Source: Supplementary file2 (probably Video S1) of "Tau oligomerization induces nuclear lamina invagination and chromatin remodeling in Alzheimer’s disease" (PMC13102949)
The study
The authors study the protein tau and the cell nucleus in Alzheimer's disease, using human brain tissue, PS19 tau mice and human iPSC-derived neurons carrying a light-inducible clustering system.

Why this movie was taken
It is one of two live-imaging movies of iPSC-derived neurons (KOLF2.1J line, NEUROG2-induced) under 488 nm blue light, which makes Cry2Olig cluster. Neurons express either OptoTau (4R1N Tau::mCherry::Cry2Olig) or the control mCherry::Cry2Olig, without tau. The file does not say which is shown; the control is more likely, but this is unsure. Red is mCherry, marking the expressed construct and its granules; green is NucSpot Live 488, a DNA dye marking the nucleus. Single panel. The printed clock runs from 0 to about 26 min over 52 frames, roughly 31 s apart if evenly spaced. Scale bar 10 µm.

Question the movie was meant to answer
During blue-light exposure, how do the red granules move in relation to the nucleus, and does the outline of the nucleus change or stay the same?

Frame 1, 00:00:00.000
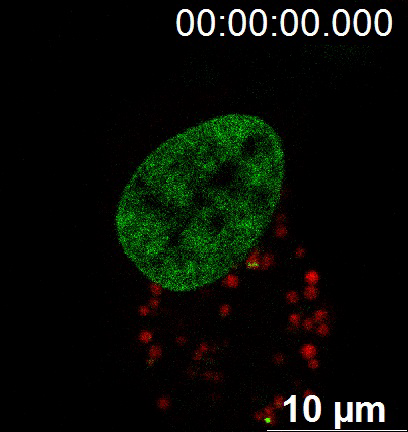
This is the cell body of a human iPSC-derived neuron, with its nucleus set to one side and most of the visible cytoplasm on the other. The nucleus is held in shape by the lamina under its envelope and by the chromatin inside, while microtubules, motors and actin outside can push or pull on it. Cry2Olig self-associates within seconds to minutes of blue light, so the illumination should drive the mCherry fusion to cluster. If the fusion carries tau, the clusters could also engage microtubules and load the envelope; without tau, they test whether clustering and light alone disturb it.

At the start the nucleus is a smooth oval of roughly 14 by 10 µm with no folds or notches. NucSpot shows mottled chromatin with dark, DNA-poor areas, some probably nucleoli. The construct is already in round granules of about 1 µm or less, with little diffuse mCherry between them, so they either formed before the clock began or are partly lysosomes, where mCherry survives degradation. A few contain green signal, possibly autofluorescence or trapped dye, which fits the lysosomal reading. Several granules lie against the nuclear edge facing the cytoplasm, without denting it, and none is evident inside. The granules alone do not reveal whether tau is present.

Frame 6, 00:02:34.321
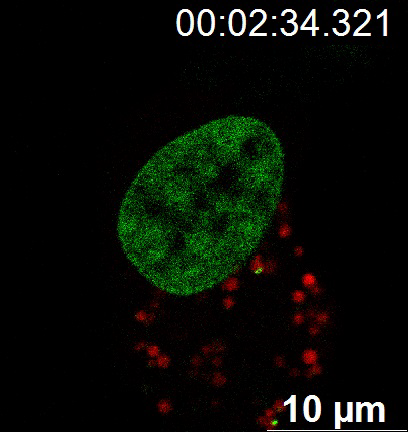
The granules behave like cargo caged in a crowded cytoplasm rather than like a population being driven to the nucleus. Most stay within about half a micrometre of where they began and keep the same neighbours. The larger movements differ in direction: a small group below one end of the nucleus shifts about 1 µm away from it, while one granule nearer the middle creeps about 0.5 µm toward it. This mix probably reflects short motor-driven pulls and active cytoplasmic jostling. A granule touching the nucleus at the start has faded from view, either moving off or leaving the focal plane.

The granules show no clear gain in number or size, so fresh light-driven clustering is not evident. The green signal travels with its granules, which strengthens the case that it belongs to them.

The nucleus keeps its smooth oval shape and chromatin pattern, shifting only about 0.2 µm. The neighbouring granules leave no dent, so any force they exert is too small to deform it visibly.

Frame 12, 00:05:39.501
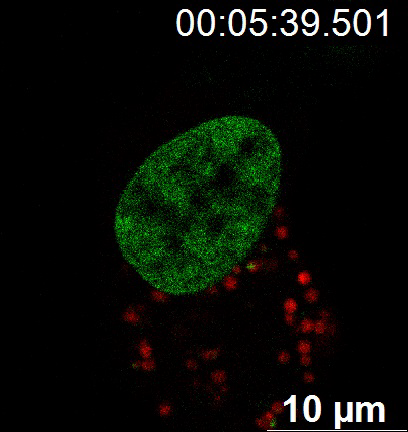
The granules keep shuffling locally, with no net flow toward the nucleus. In the column beside it, one bright granule creeps about 0.7 µm away over three minutes, while another farther out moves about 0.5 µm toward the nucleus, mostly in the last half minute. Opposite moves so close together suggest individual motor tugs or local jostling rather than one collective pull.

The nucleus shifts about 0.2 µm, and the typical granule shifts by about the same amount in a similar direction. That shared part could be movement of the whole cell or stage drift, so only the differences between granules report transport.

At the lower end a granule is clear against the envelope again by 4:07, where the one seen at the start had faded, and it stays; probably it is the same granule back in the focal plane. Two small granules also become clear against the envelope, and one just below it disappears in the last step. On the flank away from the main cytoplasm, small granules show for single frames, one beside the envelope at 4:07, too briefly to be lasting contacts.

The envelope stays smooth at all of these and the chromatin pattern holds. The granules have not clearly grown or fused after more than five minutes of light.

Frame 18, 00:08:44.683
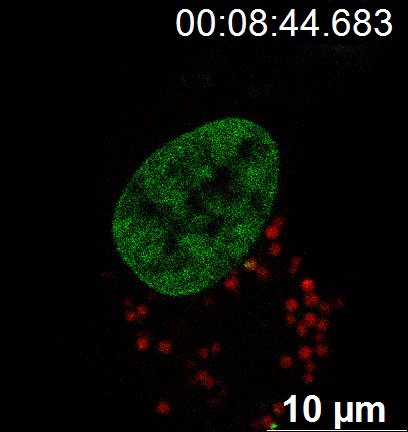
A bright granule comes up beside the nuclear envelope, but the move is local and the gain is offset by a loss. Facing the cytoplasm, between about 7:12 and 7:43, it appears against the nuclear edge with a dimmer one just behind, and the pair then slides about 0.7 µm along it. Which earlier granule is the bright one is uncertain, since it could have travelled about 1 µm or entered the focal plane. Sliding along the edge suggests a track or crowding next to the nucleus rather than firm attachment.

At the lower end, a granule that has lain against the envelope since about 4:07 fades in the last half minute, after more than four minutes of contact. Across the cytoplasm, one granule leaves its partner, reaches about 1.6 µm away, swings back, then separates again. Such reversals fit opposing motors, which can produce runs, pauses and reversals without any regulator in a purified system (PMC10662051), or a shifting tether. There is still no net recruitment.

The nucleus stays smooth beside both contacts, with its width and chromatin pattern intact, so contact alone does not deform it.

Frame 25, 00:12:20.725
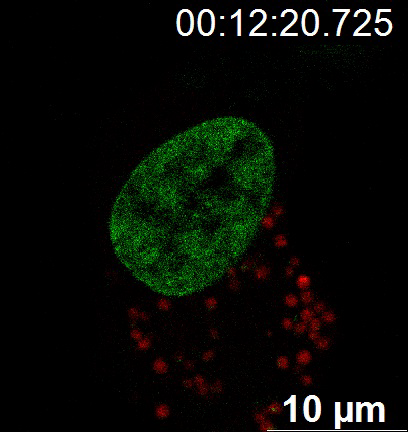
The granules keep changing position around the nucleus without collecting on it. The contact on the cytoplasm-facing edge loosens and re-forms: the leading granule parts slightly from its companion, then ends about 0.7 µm farther along the envelope while still pressed close to it. This again suggests sliding on a nearby track or through crowded cytoplasm, not anchoring. Lower on the same side, a small dim granule shows by 9:15 and is still within about half a micrometre of the envelope at the end, so some stay for minutes.

Elsewhere, arrivals and losses roughly cancel. The granule with NucSpot-channel signal fades between about 11:19 and 11:50 and a neighbour has dimmed, while two others become clear just beyond the nucleus's lower end. The nuclear dye shows no matching loss, so movement through the focal plane is more likely than bleaching or dissolution. Across the cytoplasm, one granule drifts about 1.3 µm away, mostly after 9:46, probably by slow transport or flow.

One granule near the nucleus brightens and looks broader by 10:17, about 1 µm across against a typical 0.7 µm, then narrows again by 12:21. That reversal favours focal depth or overlap over light-driven growth. The nucleus shifts only about 0.2 µm, and its smooth outline, width and main chromatin gaps persist.

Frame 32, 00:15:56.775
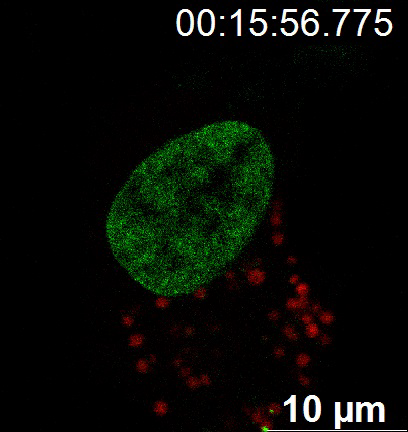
One granule travels to the nucleus and stays against it, while another contact loosens, so granules are exchanging places at the envelope rather than building up there. The granule below the nucleus's lower end closes a gap of about 0.7 µm, mostly between 13:22 and 14:55, then stays pressed to the edge. The cytoplasm-facing contact, held until about 15:26, then dims and parts from the envelope, through outward movement or a change in focal depth.

Across the cytoplasm, one granule appears to hop about 1.3 µm sideways within half a minute, then largely pauses, as expected of a short motor run. The granule near the nucleus that had narrowed looks broad again from 13:22; focusing or overlap could explain it, and its neighbours have not clearly grown. A small granule shows for a single frame beyond the opposite flank at 13:22, so that side is sparsely visited rather than empty.

The envelope stays smooth beside the new contact. The nuclear section becomes about 0.25 µm narrower while its length barely changes, and it loses width on both flanks rather than under one granule. This probably reflects slight tilt or a different depth through the nucleus, though gentle squeezing is not excluded. Part of the gap that opens at the flank contact comes from this receding edge.

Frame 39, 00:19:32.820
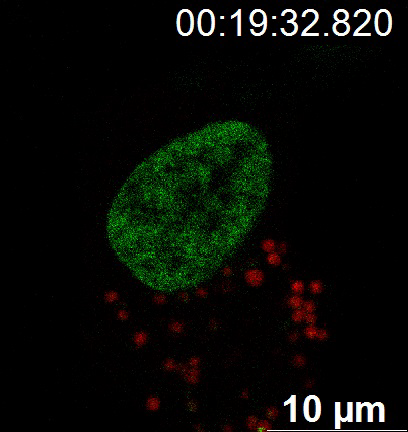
The cell's granules keep visiting the envelope and leaving it, though some stay for minutes. On the flank beside the column, a bright granule settles beside the nucleus by 16:58 and holds there with a companion until 19:02. In the next half minute the pair apparently jumps about 1.6 µm down the flank and away, leaving a clear gap. Matching spacing and brightness suggest the same two granules, moved together by a shared track or local flow. The granule that reached the lower end at about 15 minutes is still close to the edge.

Other granules move the opposite way: one climbs about 2 µm alongside the lower end, mostly by 17:29, staying more than 1 µm off it, and a small one with NucSpot-channel signal closes on the lower edge in the last minute. Column granules rearrange but remain distinct, so nearness has not visibly fused them. The large granule has stayed broad, making brief overlap less likely. Beyond the opposite flank, small granules again show only for isolated frames.

The nuclear section narrows by a further 0.35 µm, mostly from its cytoplasm-facing side, and its edge blurs slightly while the main chromatin gaps persist. A sharpness loss with narrowing fits the focal plane moving onto sloping envelope, so true narrowing is doubtful. No dent appears during or after the contacts.

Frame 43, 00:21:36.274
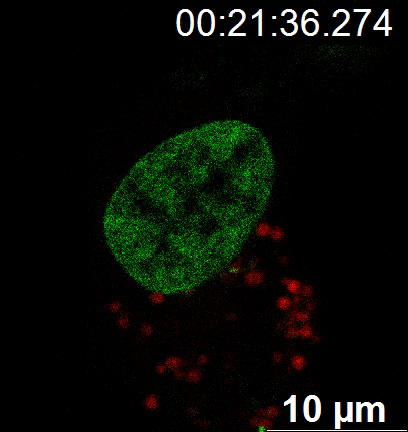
The granules again shuffle locally until 21:05. One stays near the nuclear flank while its partner moves off about 1 µm, and an outlying member of the column closes on its neighbours by about 0.7 µm. At the lower end, the granule that had been close to the envelope since about 15 minutes is gone by 20:04, while the small one with NucSpot-channel signal remains near the edge a little way along. One granule shows for a single frame about 3 µm beyond the opposite flank.

In the last half minute the whole cell appears to change together. Several granules between the nucleus and far cytoplasm vanish, column members swap brightness, chromatin gaps look different, and the nuclear section, which had narrowed to about 9.1 µm, regains about 0.65 µm of width at once as its edge sharpens. One step undoing nine minutes of gradual narrowing is best explained by a shift in focal depth, not by swelling, chromatin reorganisation or release from tension, so the narrowing was probably optical too.

New contacts therefore need caution: another granule at the lower end barely moved as the nuclear edge reached it, while the flank granule shifted about 0.8 µm to touch the envelope and a spot with NucSpot-channel signal reappeared nearby. The outline remains smooth at all of them. The large granule dims by about a third without a clear change in size.

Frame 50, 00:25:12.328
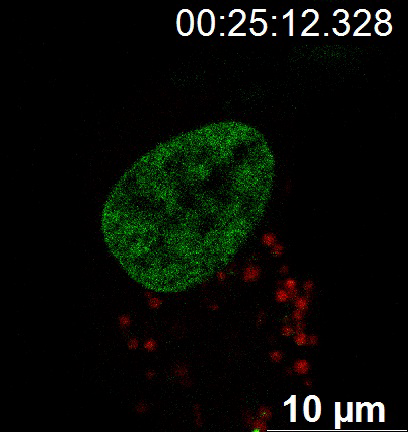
Some envelope contacts made at the end of the last interval loosen, while a small granule stays at the nucleus. The flank granule parts from the nucleus first and moves about 0.7 µm along and away from it with its companion, mostly by 22:38; the gap then holds. The granule at the lower end, which the nuclear edge had just reached, lies against it until about 22:38 and sits a few tenths of a micrometre farther off from around 24:10. Granules beyond the lower end lie about 1 µm farther out, probably carried by shared flow or strain, though their identities are uncertain. Those deeper in the cytoplasm fade, probably by leaving focus.

On the cytoplasm-facing edge, a small granule dim since 21:36 becomes clear by 24:41 without having moved up to the envelope: a granule has been followed at this place since about 9:15, mostly within half a micrometre of the edge and never more than about 0.9 µm away, moving over as the nucleus shifts. It may be tethered near the envelope or caged beside it.

The nucleus shows no dent where contacts released, and its width holds at about 9.7 to 9.8 µm. The large granule is bright and broad again beside distinct neighbours, which favours focal depth over growth. After 25 minutes of light, neither net recruitment nor lasting deformation is evident.

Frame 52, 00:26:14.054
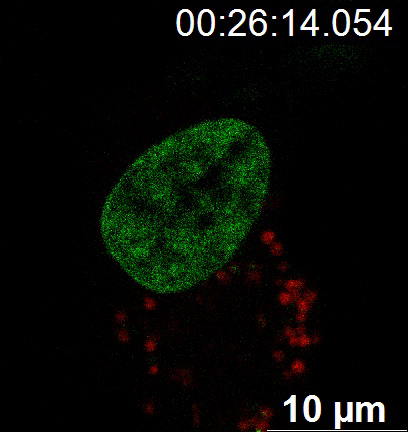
The granules end the movie as they began, moving locally without being drawn to the nucleus. The small granule on the cytoplasm-facing edge keeps its place, still within about half a micrometre of the envelope as it has been for much of the movie, and leaves no dent. A spot with NucSpot-channel signal becomes clearer beside it by 25:43; as it lies outside the smooth envelope, where a similar spot has come and gone since the start, it is probably granule label or autofluorescence rather than escaped chromatin. The flank pair barely moves, keeping its gap, while one granule beyond the nucleus's lower end shifts about 0.9 µm.

The large granule loses more than half its brightness in the last half minute without moving away, again suggesting a depth change. The nucleus moves about 0.1 to 0.2 µm as a whole, its chromatin shifting with it, while its length and width stay the same.

Over 26 minutes of light, most granule contacts are brief and reversible, one small granule lingers, and the nucleus stays a smooth oval. That fits clusters that do not load the envelope, as expected of the control, but cannot prove tau is absent.

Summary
In this neuron the nucleus is held in shape by its lamina and chromatin, while granules marked by mCherry move in the cytoplasm beside it, probably through motors, tethers and active jostling. Blue light should make Cry2Olig cluster, but round granules are already present at 0:00, with little diffuse mCherry to recruit. They stay about 0.7 µm across and do not clearly increase in number in 26 minutes; one broader granule brightens and dims, probably with focal depth. Granules typically move about 0.2 µm per half minute, with occasional jumps of 1 to 2 µm. Most contacts with the envelope form and break: one at the lower end until about 8:14, one sliding along the flank from about 7:43, one at the lower end from about 15 to 19.5 minutes, and a flank pair that leaves after 19:02. One small granule stays within about 0.9 µm of the cytoplasm-facing edge from 9:15 to the end. The column granules keep a spacing of about 1 µm and mostly stay distinct. NucSpot shows the nucleus staying a smooth oval. Its section narrows gradually from about 10.0 to 9.1 µm by 21:05, then regains 0.65 µm in one half-minute step as its edge sharpens, so focal depth is the likely cause.

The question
The granules move around the cytoplasm-facing side of the nucleus, approaching, sliding along and leaving it, without net accumulation. If anything they spread slightly outward: granules centred within 0.7 µm of the edge fall from about five in the first minutes to about two in the last four, and long-tracked granules end a median 0.4 µm farther from it, though focus contributes. The nuclear outline stays essentially unchanged apart from the probably optical narrowing: no visible dent, fold or lobe appears, including beside granules in contact. The frames at 0:00, 5:39, 15:56, 21:36 and 26:14 show this; the last two show a granule touching the lower end and then separated, with a smooth edge both times.

For this cell and plane, the movie answers clearly about outline and partly about movement, because granules cross the focal plane and identities can be lost. The study's other movie shows a nucleus with a notch about 1 µm deep facing its granules from the first frame, and the notch does not clearly deepen over 30 minutes. That contrast makes this smooth nucleus more likely the control, but neither file names its construct, and one cell of each cannot separate tau from variation between cells. Nor can this movie say what light itself did, since no dark period is shown.

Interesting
The granules exist from the first frame, and a few carry NucSpot-channel signal that travels with them. They may be lysosomes, where mCherry keeps its fluorescence (PMC3931630), rather than fresh clusters (moderate confidence). Test with LAMP1 co-labelling, dark-kept neurons, and imaging without NucSpot to separate dye from autofluorescence.

The granules form two groups flanking a sparser central cytoplasm. On the opposite side of the nucleus, small granules show only for isolated frames, some close to the envelope, so that side is visited but not occupied in this plane. Microtubule layout or an organelle such as the Golgi might guide or exclude them, and these granules may be moving fast (low confidence). Test with faster imaging, z-stacks, Golgi and microtubule markers, and brief nocodazole, which in MAPT-mutant neurons also reverses nuclear invaginations (PMC6335264).

The nucleus ends about 1 µm to one side. The granules share roughly two thirds of that sideways shift, as whole-cell movement or stage drift would give, but many also slide outward. The small lingering granule goes along with the nucleus, so it may be tethered near the envelope (low confidence, since it is dim and could be more than one granule). Test with fixed fiducial beads, an envelope marker, and disruption of the LINC complex.

